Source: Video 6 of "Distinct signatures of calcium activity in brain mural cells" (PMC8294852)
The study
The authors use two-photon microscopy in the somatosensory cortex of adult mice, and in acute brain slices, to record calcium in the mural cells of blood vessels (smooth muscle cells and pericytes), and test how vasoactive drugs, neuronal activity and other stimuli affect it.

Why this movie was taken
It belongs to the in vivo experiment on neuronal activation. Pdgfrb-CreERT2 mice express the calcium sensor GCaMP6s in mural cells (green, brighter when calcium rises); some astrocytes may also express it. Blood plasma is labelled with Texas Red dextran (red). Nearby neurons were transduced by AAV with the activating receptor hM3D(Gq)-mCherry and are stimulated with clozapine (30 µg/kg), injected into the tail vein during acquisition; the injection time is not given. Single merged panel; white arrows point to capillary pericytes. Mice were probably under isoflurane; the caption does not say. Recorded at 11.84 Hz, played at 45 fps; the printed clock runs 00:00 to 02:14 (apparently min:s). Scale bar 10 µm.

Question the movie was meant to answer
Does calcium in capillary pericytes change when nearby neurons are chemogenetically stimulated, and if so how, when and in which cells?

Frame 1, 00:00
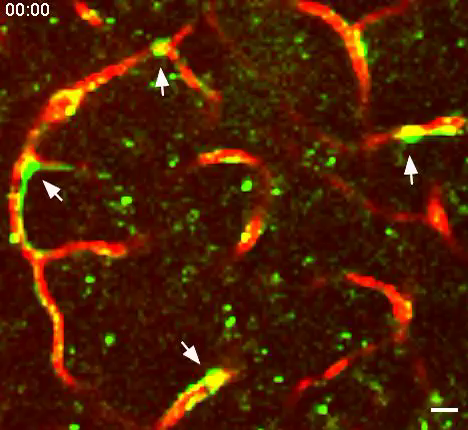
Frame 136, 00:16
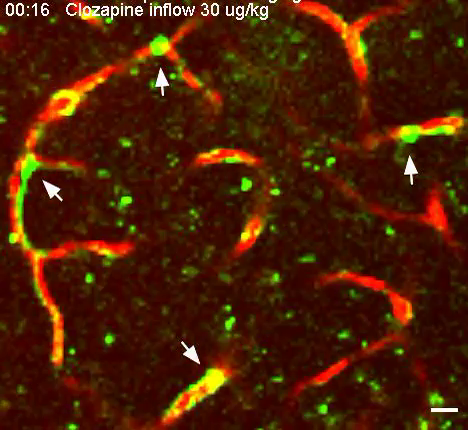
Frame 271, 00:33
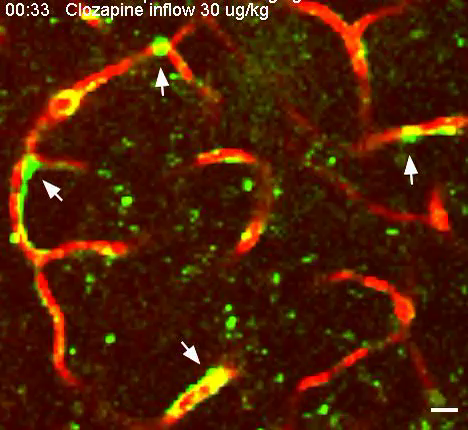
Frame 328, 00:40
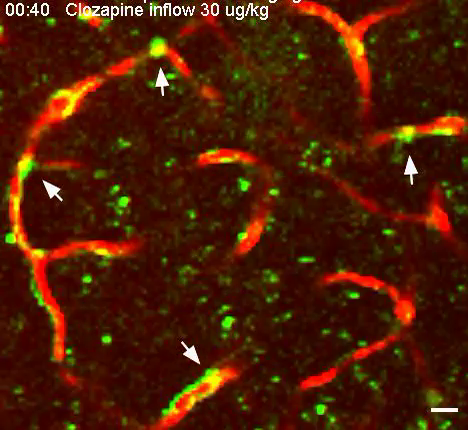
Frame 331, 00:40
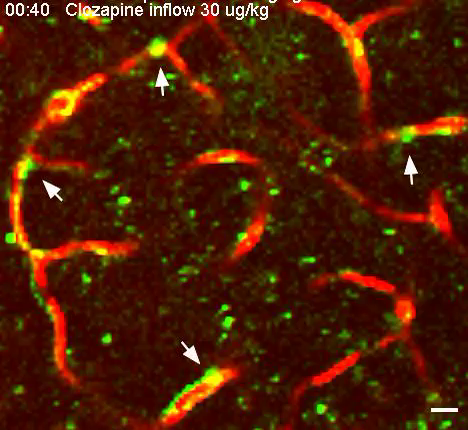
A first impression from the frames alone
Staggered, sustained loss of pericyte calcium signal after the clozapine label. Seen: three somata (left-hand, upper, right-hand) reach a common low around 01:13-01:14 and partly rebound. The lower soma falls only at 01:37-01:38, and all four stay low to the end, while puncta away from vessels stay bright. Inference: a decrease in resting calcium after neuronal activation, arriving cell by cell rather than as one step. This could reflect local neuronal signals at each cell more than one circulating or conducted signal. Focal drift enlarges the effect by an unknown amount, and direct clozapine action is not excluded.

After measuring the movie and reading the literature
Brain pericytes dim gradually after nearby neurons fire
After the drug meant to activate nearby neurons is given, the calcium glow of all four marked capillary pericytes in this one recording sinks and stays low, as the authors already report; the apparent cell-by-cell timing depends on how brightness is measured and does not show how the signal reaches each cell.

Capillary pericytes normally flicker with calcium. The question was what four of them do when nearby neurons are driven, and whether they respond together or one by one.

What this movie cannot test comes first. It has no calcium-independent marker, no receptor-free animal and no neuronal recording. Cause and true size of the loss therefore stay open here.

The loss is seen in 4 of 4 marked somata after one injection: from about 190-220 grey levels to 15-73, without recovery by 134 s. A dip at 73-75 s with a rebound appears in unclipped rim pixels of all four, including the lower cell.

The order of the cells is weaker. Soma centres are 80-90% clipped at the start, and the lower one remains about 60% clipped until about 80 s. Clipping rim traces artificially delayed their half-falls by 3-25 s and moved the lower cell from 89 to 97 s, the reader's time. With an early baseline the lower cell is last in 5 of 5 pixel choices; with a later baseline the right cell is last in 4 of 5. Only the left cell is consistently first. Against my view, clipped cores keep the lower cell last and processes spread over 47-96 s.

The control offered by puncta fails in part. About half of those chosen early fade, and the pattern around each soma decorrelates to 0.49-0.71; the one punctum close to a soma fades. Focus drifted, most at the right cell.

Drift alone is still unlikely, about 15%. It is smooth, while the somata dip and rebound, and two of four somata still flash late. None of four baseline movies collapses, though two lose about 30%. I put a genuine fall, enlarged by drift, at about 75%.

That local neuronal signals reach each cell separately is untested and not supported. Four cells and one injection cannot separate it from a common signal with differing sensitivity, or from clipping and drift. A common drive is not shown either: correlation between somata falls to 0.09 after correction.

The paper reports the main effect with this movie and plots a pericyte that keeps peaking after clozapine before going flat. It adds an outside-area control and next-day recovery; its alignment handles xy only. The nearest other paper opened shows the same direction of change with whisker-pad stimulation. What is left as new, the timing between neighbours, is not secure.

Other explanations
1. Focus drift alone, about 15%. For: exchange of puncta and vessels, local pattern loss at 4 of 4 somata. Against: dip-rebounds and late flashes.

2. True cell-by-cell arrival by local neuronal signals, about 15%. For: left earliest by last crossing in 10 of 10 measurements; left and lower intervals do not overlap, and processes spread over 47-96 s. Against: order of the others changes with baseline; clipping shifts timing by up to 25 s; drift differs by position; neurons not recorded.

3. A common circulating or conducted signal with differing sensitivity, about 35% as source of the timing (inference). For: shared dip in 4 of 4. Against: rim correlation of 0.41 at 0-60 s falls to 0.09, p = 0.07, after regressing movement and frame signals, so a common drive is not shown.

4. Timing mainly a product of clipping, drift and ordinary fluctuations, about 50%. For: a check. Against: the left cell stays earliest. (Items 2-4 share the timing question; item 1 concerns the loss.)

5. Direct clozapine action, about 5%: the outside-area control argues against, but tests signal frequency, not resting brightness.

6. Bleaching, about 5%. Against: some puncta brighten. For: frame background falls 16.7 to 11.0 and two baseline movies end about 30% lower.

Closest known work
PMC8294852 (opened, source): same movie and same sustained loss; does not compare timing between neighbours. PMC12491807 (opened, passages): whisker-pad stimulation lowers calcium in ensheathing (n = 33) and thin-strand (n = 42) pericytes, somata and processes; same direction, brief stimulus, averaged, no cell-to-cell timing in the passages read. PMC13671071 (opened, passages): thin-strand pericytes sense neuronal activity through K_ATP channels and signal through endothelium; mechanism only. Rungta 2018 and Khennouf 2018, cited by the source for similar drops, did not come up in searches and were not opened. Left as new: only a possible timing difference among four cells in one recording, which is not secure.

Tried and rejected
Focus jump at 86-92 s: fixed-region puncta seemed to switch on; per-frame alignment showed a flip of about one native pixel. Early common dip at 18.5-22.5 s: rims left 97 to 65, right 108 to 55, lower 101 to 73, upper 84 to 63, puncta 57.9 to 58.2; 4 of 4 cells but one event, with a small sideways shift and similar dips later, so not claimed. Synchrony among the four somata: not significant after covariates, although the covariates could also remove real signal. Red vessel area rose at the lower cell (1227 to 1497) and left trunk (729 to 806), fell at the right (586 to 561) and was flat at the left lower segment (1178 to 1180); confounded by focus. Search for stable puncta beside each soma as local focus control: one found, faded. A check returned nothing; repeated as a check.

